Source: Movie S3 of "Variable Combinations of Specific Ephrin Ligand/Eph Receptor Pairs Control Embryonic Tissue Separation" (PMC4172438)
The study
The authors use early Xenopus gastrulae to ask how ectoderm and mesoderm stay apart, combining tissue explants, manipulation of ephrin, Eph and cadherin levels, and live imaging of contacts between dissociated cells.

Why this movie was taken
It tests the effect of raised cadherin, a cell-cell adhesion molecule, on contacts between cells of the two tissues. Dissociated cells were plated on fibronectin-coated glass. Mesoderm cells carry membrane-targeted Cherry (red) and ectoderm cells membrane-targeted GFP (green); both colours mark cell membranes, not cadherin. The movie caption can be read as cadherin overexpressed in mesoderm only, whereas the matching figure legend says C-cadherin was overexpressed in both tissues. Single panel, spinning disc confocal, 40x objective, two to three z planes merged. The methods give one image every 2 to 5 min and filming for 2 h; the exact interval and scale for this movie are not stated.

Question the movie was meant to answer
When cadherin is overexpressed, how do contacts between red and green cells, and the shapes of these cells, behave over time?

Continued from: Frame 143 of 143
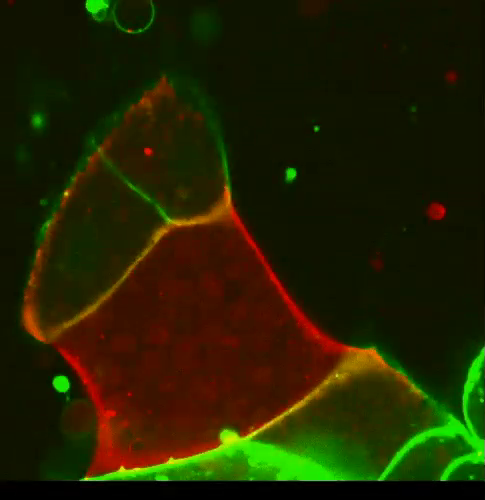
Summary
C-cadherin can hold a contact together while cortical actomyosin reshapes the cells, opposing the ephrin-Eph repulsion known to separate these tissues. The opening title says both tissues were injected with cadherin. Here a mesoderm cell holds ectoderm on both sides from frame 31 to frame 143. Only 15 distinct images lie behind these frames, each held for seven or eight, so at 2 to 5 min per image the span is roughly 28 to 70 min; the true interval is not given. The mesoderm bridge more than doubles in width by frame 46. The left ectoderm cell blebs, shrinks its profile to little more than half by frame 61 and is a pair at frame 69, probably after rounding up and dividing; the pair then spreads to more than twice its frame-76 profile by frame 136, still attached to mesoderm. By frame 76 the right ectoderm cell has an ectoderm neighbour. At frame 99 the mesoderm has lost its long upper arm, probably after an anchor gave way, yet both contacts survive. Cherry then spreads around the left pair (frames 106 to 121). The mesoderm reaches a third GFP-labelled body, itself flattening, at frame 121 and borders it almost continuously by frame 136. Contact lengths and angles fluctuate throughout, so adhesion persists without freezing the cells.

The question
The movie answers partly. Mesoderm-ectoderm contacts persist and remodel: they lengthen, shorten and tilt, but no visible gap opens in any distinct image (compare frames 31, 83, 99, 121 and 143). The neighbouring ectoderm cell also overlaps Cherry-labelled membrane at the edge of view in every image from frame 31 to 83. The initially rounded ectoderm cells come to have straighter, more angular sides, and the stretched mesoderm cell becomes compact and broadly joined to its partners. In the authors' wild-type recording (Movie S1), ectoderm and mesoderm instead pull apart and leave dark gaps while like-cell contacts hold. The contrast fits raised cadherin overriding repulsion. It does not prove it: the two recordings show one group each, in one the mesoderm is a patch and in the other an isolated cell, and cadherin is not labelled. Merged planes can hide narrow gaps, and brief detachments between images would be missed.

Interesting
First, Cherry comes and goes on ectoderm free margins (frames 46 to 76, 106 to 143). Thin mesoderm sheets probably wrap the ectoderm; transferred membrane is possible. Moderately confident. Full z-stacks with faster imaging, or bleaching the mesoderm's Cherry to see whether the margin recovers, would separate these.

Second, contact curvature changes. Ectoderm bulges into mesoderm at frame 31, as expected from its stiffer cells (PMC5537356), but by frame 143 the left contact points into the ectoderm pair and the right bows slightly toward ectoderm. The pressure or tension balance may have shifted, or the partition may pull the left contact. The shape change is clear, its cause uncertain. Laser-cutting the partition and measuring cortical tension by micropipette would test this.

Third, the right ectoderm cell nearly loses its like-cell junction (frames 129 to 134) while its mesoderm contact holds. Unequal cadherin or uneven pull could explain this. Low confidence, from one pair. Tagged cadherin and controlled pair-separation force measurements would test it.

